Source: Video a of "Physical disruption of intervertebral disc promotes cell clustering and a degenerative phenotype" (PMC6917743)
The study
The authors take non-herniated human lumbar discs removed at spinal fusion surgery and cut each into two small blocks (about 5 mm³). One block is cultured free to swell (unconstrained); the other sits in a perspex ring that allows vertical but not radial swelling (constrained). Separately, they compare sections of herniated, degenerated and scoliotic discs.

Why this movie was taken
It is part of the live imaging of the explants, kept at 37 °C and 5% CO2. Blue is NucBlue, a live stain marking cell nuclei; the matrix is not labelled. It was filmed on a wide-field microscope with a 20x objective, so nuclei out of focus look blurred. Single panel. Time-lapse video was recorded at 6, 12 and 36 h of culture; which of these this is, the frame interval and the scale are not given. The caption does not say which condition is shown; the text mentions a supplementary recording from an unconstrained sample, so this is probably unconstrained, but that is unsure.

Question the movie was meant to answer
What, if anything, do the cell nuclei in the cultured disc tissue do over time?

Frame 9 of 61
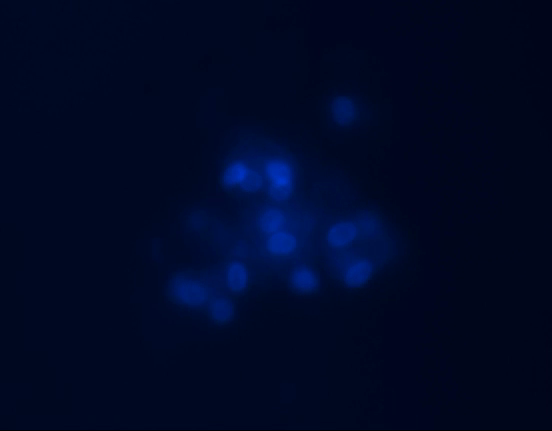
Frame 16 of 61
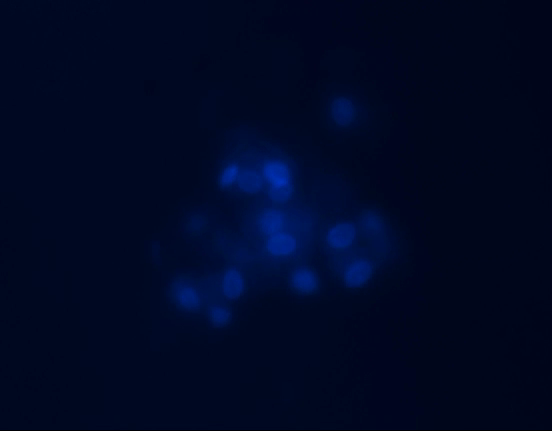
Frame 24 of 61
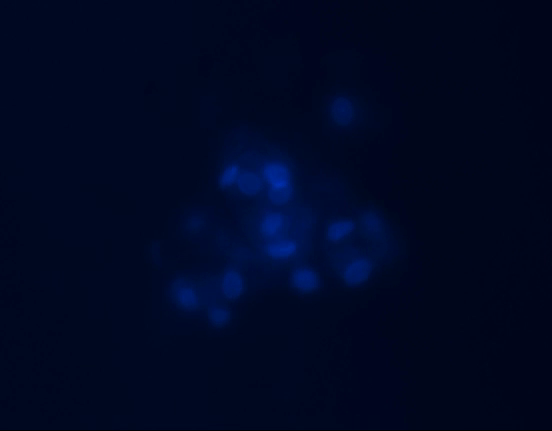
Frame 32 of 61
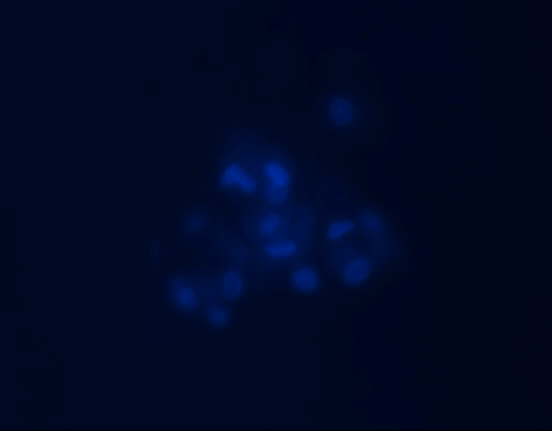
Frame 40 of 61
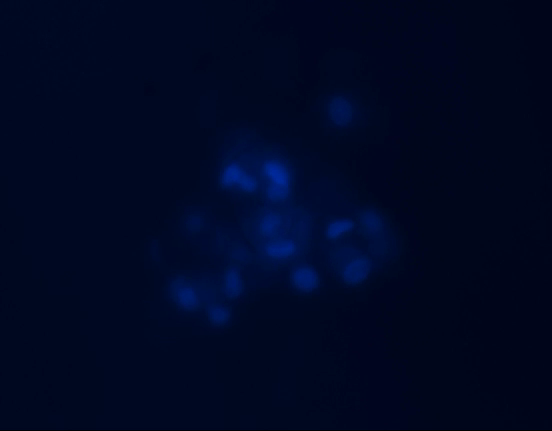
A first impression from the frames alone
One-way switch from oval to slim nucleus, abrupt in some cells and slow in others. Seen: nuclei narrow at frames 9-11, 20, 24-26, near 31, 34-40 and from about 45. Some change within one or two frames and others over several, and none rounds up again. Cells do not change in order of position, so no wave crosses the group. The lower middle oval stays round to the end. Inference: each cell seems to pass its own threshold and then lock in, as with membrane or cytoskeletal failure, vacuole expansion or cumulative light dose. Known: repeated excitation of Hoechst-type dye can stress cells, so the imaging itself may be the trigger. If so, such movies may report light damage rather than tissue swelling.

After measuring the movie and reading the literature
Disc cell nuclei turn slim and stay slim
In one cluster of human spinal-disc cells left free to swell, six of eight measured nuclei go from wide to slim, some in a single frame and some slowly, and none goes back, but these flat images cannot tell a nucleus that has shrunk from one that has rolled onto its edge.

What cannot be tested comes first: with flat wide-field images of nuclei only, no z-stack, membrane label, death reporter, dose series or constrained sister movie, the cause of the shape change is open.

What is seen is real. In this one cluster, six of eight measured nuclei lose 16-37% of their width; an isolated one loses 13% by late shortening, and one, lower middle, does not narrow. Three more narrow by eye. Central bar and right upper change in one to two frames (19-21), lower-left large in about three, right lower in six and lower-left oval in ten. None of the six re-widens beyond the noise of the control nucleus. A second width method confirms the two slow cases while lower middle stays flat. Drift, focus, saturation and bleaching do not explain local steps.

The first reader inferred that each cell crosses its own threshold and locks. I cannot confirm or refute this. Some early events share frames and come with jolts: lower-left nuclei shift together by 4-7 px, and central bar and right upper move in opposite directions at frame 20. Including such jolts, the clustering is modest (p = 0.035). For narrowing alone it is not significant (p = 0.08 or weaker), and lower-left oval jumps at frame 11 but narrows only at 37. So bursts are a suggestion only.

The authors watched this movie too. The text reports rotational cell movements at irregular times and the supplement captions the video as rotational movement during unconstrained swelling. Rolling a flattened nucleus onto its edge would shift the centroid, keep the long axis and conserve light, and the frame-20 pair shows much of this. Against rolling alone, all six end slim, each must roll about its own long axis, and the slow cases hardly move. Light does not decide: peak rise is below the prediction for rolling, but flattening predicts the same. I lean slightly to flattening or condensation, with rolling nearly as likely.

Light damage is possible but untested. Published Hoechst imaging shows untreated neuronal nuclei unchanged for six hours and drug-treated ones shrinking, and condensation can reverse, so no commitment to death is shown.

The annulus movie shows already slim nuclei with no switch in four tracked cells; it is another cell type. The finding rests on one cluster. What is left as new beside the source paper is the measured narrowing without reversal, not its cause: a modest result.

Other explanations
1. Rolling of a flattened nucleus to an edge-on view, close to the authors' reading (about 40%). For: centroid shifts of 5-6.5 px at frame 20, long axis kept across the event in right upper, right lower and lower-left oval, light roughly conserved. Against: 6 of 6 end slim and none opens; each must roll about its own long axis; late cases shift little. The in-focus peak should rise 1.3-1.6 fold (simulation) and rises about 1.1, but dye-conserving collapse predicts the same and defocus lowers both, so this does not separate them.
2. Light or dye damage as trigger (about 15%; overlaps the best explanation). For: bleaching shows real dose; slow one-way late changes. Against: lower middle, under the same light, does not narrow. Untested.
3. Small matrix slips as trigger of the early changes (about 20%; overlaps the best explanation and rival 1). For: lower-left nuclei shift 4-7 px together at frames 8-14; central bar and right upper change in the same frame and move in opposite directions. Against: lower-left oval jumps at frame 11 without narrowing until 37; narrowing onsets alone do not cluster.
4. Lysis with dye loss (about 5%): light mostly conserved, but lower-left oval falls to 0.74-0.81 against 0.82-0.92 in references, and lower-left large to 0.67-0.76 against 0.82-1.00, so partial loss is possible there.
5. Focus, drift, codec or bleaching artefact (under 5%).

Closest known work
Nearest: PMC6917743 (opened; the source): same movie, read as rotational movement, no shape measured. Left as new: the measured narrowing in 6 of 8 nuclei, without reversal, at very different speeds.
PMC3599614 (opened at passages): nearest on nuclear shrinkage. Hoechst time-lapse of neurons; untreated nuclei unchanged over 6 h, staurosporine nuclei shrink to about 41% of area without propidium uptake. Same: shrinking Hoechst-stained nuclei; differs: 2D neurons, drug, hourly frames. It also speaks against harm from such imaging being inevitable.
PMC10329692 (opened at passages): nuclear condensation can reverse once the stressor goes; so staying slim in a short movie is not commitment.
PMC11468280 (opened at passages): Hoechst concentration and light limits; no shape switch in the passages read.
PMC6718620 (abstract only): disc cells nested in lacunae.

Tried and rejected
Shared bursts as a firm claim: dropped, since narrowing onsets alone give p 0.08-0.54 depending on window and merging; the a check result depends on mixing position jumps with narrowing and counting neighbours separately. Circular-shift coincidence test (p 0.0002) set aside for trends and overlapping windows. Whole-frame difference peaks at frames 8, 24, 42 match no shape step. Light as a test of rolling against flattening: not discriminating. Profile widths of central bar and right upper and tracks of the right-rim and upper-left nuclei were spoilt by neighbours. The growing right upper to right lower distance (39 to 47 px) partly follows from one-sided narrowing, so not taken as swelling.

